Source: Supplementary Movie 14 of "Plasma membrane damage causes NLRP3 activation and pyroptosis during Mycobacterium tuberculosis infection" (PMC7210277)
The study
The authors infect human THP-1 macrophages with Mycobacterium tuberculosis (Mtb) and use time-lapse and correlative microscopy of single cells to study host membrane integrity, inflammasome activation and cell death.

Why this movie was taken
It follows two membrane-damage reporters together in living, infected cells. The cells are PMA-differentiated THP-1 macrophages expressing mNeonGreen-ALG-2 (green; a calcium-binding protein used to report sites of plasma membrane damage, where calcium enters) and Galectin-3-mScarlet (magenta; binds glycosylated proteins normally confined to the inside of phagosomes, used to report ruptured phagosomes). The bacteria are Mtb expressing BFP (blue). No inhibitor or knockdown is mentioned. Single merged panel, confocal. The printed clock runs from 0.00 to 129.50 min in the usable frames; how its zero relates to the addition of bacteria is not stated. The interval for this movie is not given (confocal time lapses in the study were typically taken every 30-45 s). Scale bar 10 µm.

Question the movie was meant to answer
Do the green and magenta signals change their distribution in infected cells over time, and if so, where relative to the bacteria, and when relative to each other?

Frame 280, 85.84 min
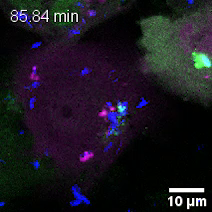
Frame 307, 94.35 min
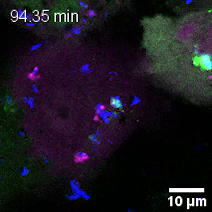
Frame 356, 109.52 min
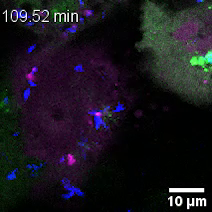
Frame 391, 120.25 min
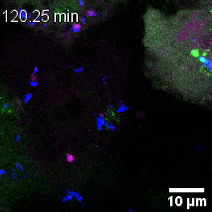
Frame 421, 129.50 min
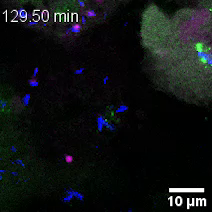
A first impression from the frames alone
Galectin-3 sites respond differently to lysis: one compact body survives, another disappears with the cytosol. Seen: at 111.00 min the spot beside the aggregate and the lower-margin body are both bright. By 114.70 min the spot is almost gone, in step with the diffuse pool. The coat opposite the aggregate is dim but lasts to 129.50 min, and the lower body stays bright, round and separate from visible bacilli. Lysis therefore acts as a natural washout. Inference: glycan binding alone should have kept all three sites. The lost spot may hold rapidly exchanging Galectin-3 that needs a free cytosolic pool. The surviving body may be cross-linked, condensed or enclosed in a second membrane such as an autophagosome. It would then be an older, processed remnant rather than a fresh coat. A focus change at the spot is possible, but the adjacent bacteria stay in view.

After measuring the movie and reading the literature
Some galectin-3 deposits outlast cell lysis, most fade
In two lysing infected macrophages, most of the measured galectin-3 deposits faded within minutes as the cell's free galectin-3 leaked away, but one compact deposit in each cell (1 of 3 and 1 of 5 measured) kept most of its signal for about 20 minutes.

Galectin-3 marks ruptured phagosomes by binding glycans normally hidden inside them. At lysis the free galectin-3 leaks out, which shows which deposits keep theirs.

Not tested, because the movies cannot: FRAP, glycan competition, protease protection, LC3B at lysis, raw z-stacks. Cause is therefore open.

In the main movie the contrast is real but graded. As the cytosol falls to about 16%, the aggregate spot falls to about 13% and the opposite coat to about a third, while 1 of 3 sites, the lower body, keeps 65-80%. The first reader took the coat as lasting; it drains alongside the spot. Neighbouring cells exclude bleaching. Focus or shape explains part: the coat drops before most cytosolic loss, and bacteria at the spot dim and later recover, although its galectin-3 does not. Clipping could hide some loss in the lower body; a clip-tolerant estimate gives about 74% kept.

Movie 15 is stronger. In one cell, a large galectin-3/ALG-2 body loses red, 216 to 72, while green barely changes, 199 to 189, so it stayed in focus. Three other regions fade, and 1 of 5 regions, a compact body, stays flat for about 25 min with constant area. Two cautions apply: this body moved into its window at lysis, so its earlier level is unknown, and background-corrected sums show little further loss at two regions after 122 min. In Movie 22 one silica-induced deposit vanishes at lysis while ALG-2 remains (by eye). Movie 9 speaks partly against washout: its fresh coat loses most of its signal before the cytosol does, and then persists dimmer. Movie 20 is confounded by focus.

So 2 of 8 measured sites, in two cells, held their galectin-3. 'Older remnant' fails as stated: the oldest main-movie site was lost, and so was a long-standing body in Movie 15. Both survivors are compact, and the main one slid off its bacillus and rounded first. Two survivors cannot establish compactness as the cause. Cross-linking, condensation, a second membrane, or stripping of the other coats by proteases or competing glycans all remain possible.

The source paper's figure from this movie ends long before lysis. Figs 7 and 8 were not opened. The nearest paper opened describes galectin-3 condensates that recruit ALG-2 in damaged cells; another shows pyroptotic corpses keep organelles. What remains new is unequal galectin-3 keeping between sites of one lysing cell. Six searches found no report of it.

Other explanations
1. Focus or shape change: about 0.25 as main cause in the main movie, 0.05 in Movie 15. For: BFP dips and the early coat fall. Against: BFP recovers while Gal-3 keeps falling; ALG-2 stays in the Movie 15 body.
2. Display clipping hides equal loss in the brightest body: about 0.2 main, 0.05 Movie 15. For: sites near display maximum, lower body shrinks. Against: about 74% on the clip-tolerant estimate; constant area in Movie 15.
3. Photobleaching: <0.05. Against: neighbour controls.
4. Ligand stripped or destroyed (protease, membrane break-up, competing glycoproteins entering): about 0.3, compatible with the observation. No test run. Movie 9's loss before cytosolic loss suits active removal or compaction better than washout.
5. Survivor inside a second membrane: about 0.3. For: LC3B follows Gal-3 in 98% of the paper's events. Against: most coats should then survive; the authors find sequestration inefficient. Untested here.
6. Survivor cross-linked or condensed: about 0.3. For: rounding. Against: no FRAP or competition test. ALG-2 does not decide it: the main survivor has little green (max 62), the Movie 15 survivor is green-positive, and the strongest ALG-2 body loses Gal-3.

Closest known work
NEAREST: PMC13542199 (opened at passages). In lysosome-damaged HeLa/U2OS cells Gal-3 puncta are glycoprotein-induced condensates that recruit ALG-2, recover in FRAP and are secreted as unenclosed large particles. Same: damaged-compartment Gal-3 as an exchanging, condensed pool. Different: no infected or lysing cell compared site by site in the passages read. Left as new: unequal keeping of Gal-3 between sites in one lysing infected cell, and Gal-3 loss with ALG-2 kept on the same body.
PMC10611922 (opened at passages): pyroptotic corpses release soluble proteins and keep organelles. Same: soluble pool leaves, organelles stay. Different: no galectin passage returned.
Abstract openings only: PMC7060198, PMC11538691 (Gal-3 phase separation); PMC6294780 (pyroptosis dynamics); PMC8406326, PMC10325092 (galectins and Mtb).
Six searches returned no study of Gal-3 retention at lysis; open-access titles and abstracts only.

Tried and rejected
Age as the explanation: onset times contradict it. ALG-2 as stabiliser: not sufficient. Bleaching: rejected by neighbour controls. Background-subtracted cytosol curve: went negative because the dark regions held the scale bar or haze; raw values used. Fitted clipped Gaussian peaks: unstable, not relied on. Movie 15 sums over a falling cytosol: show little late loss at two regions, reported under evidence against. Movie 20: not counted, the plane changes at collapse.

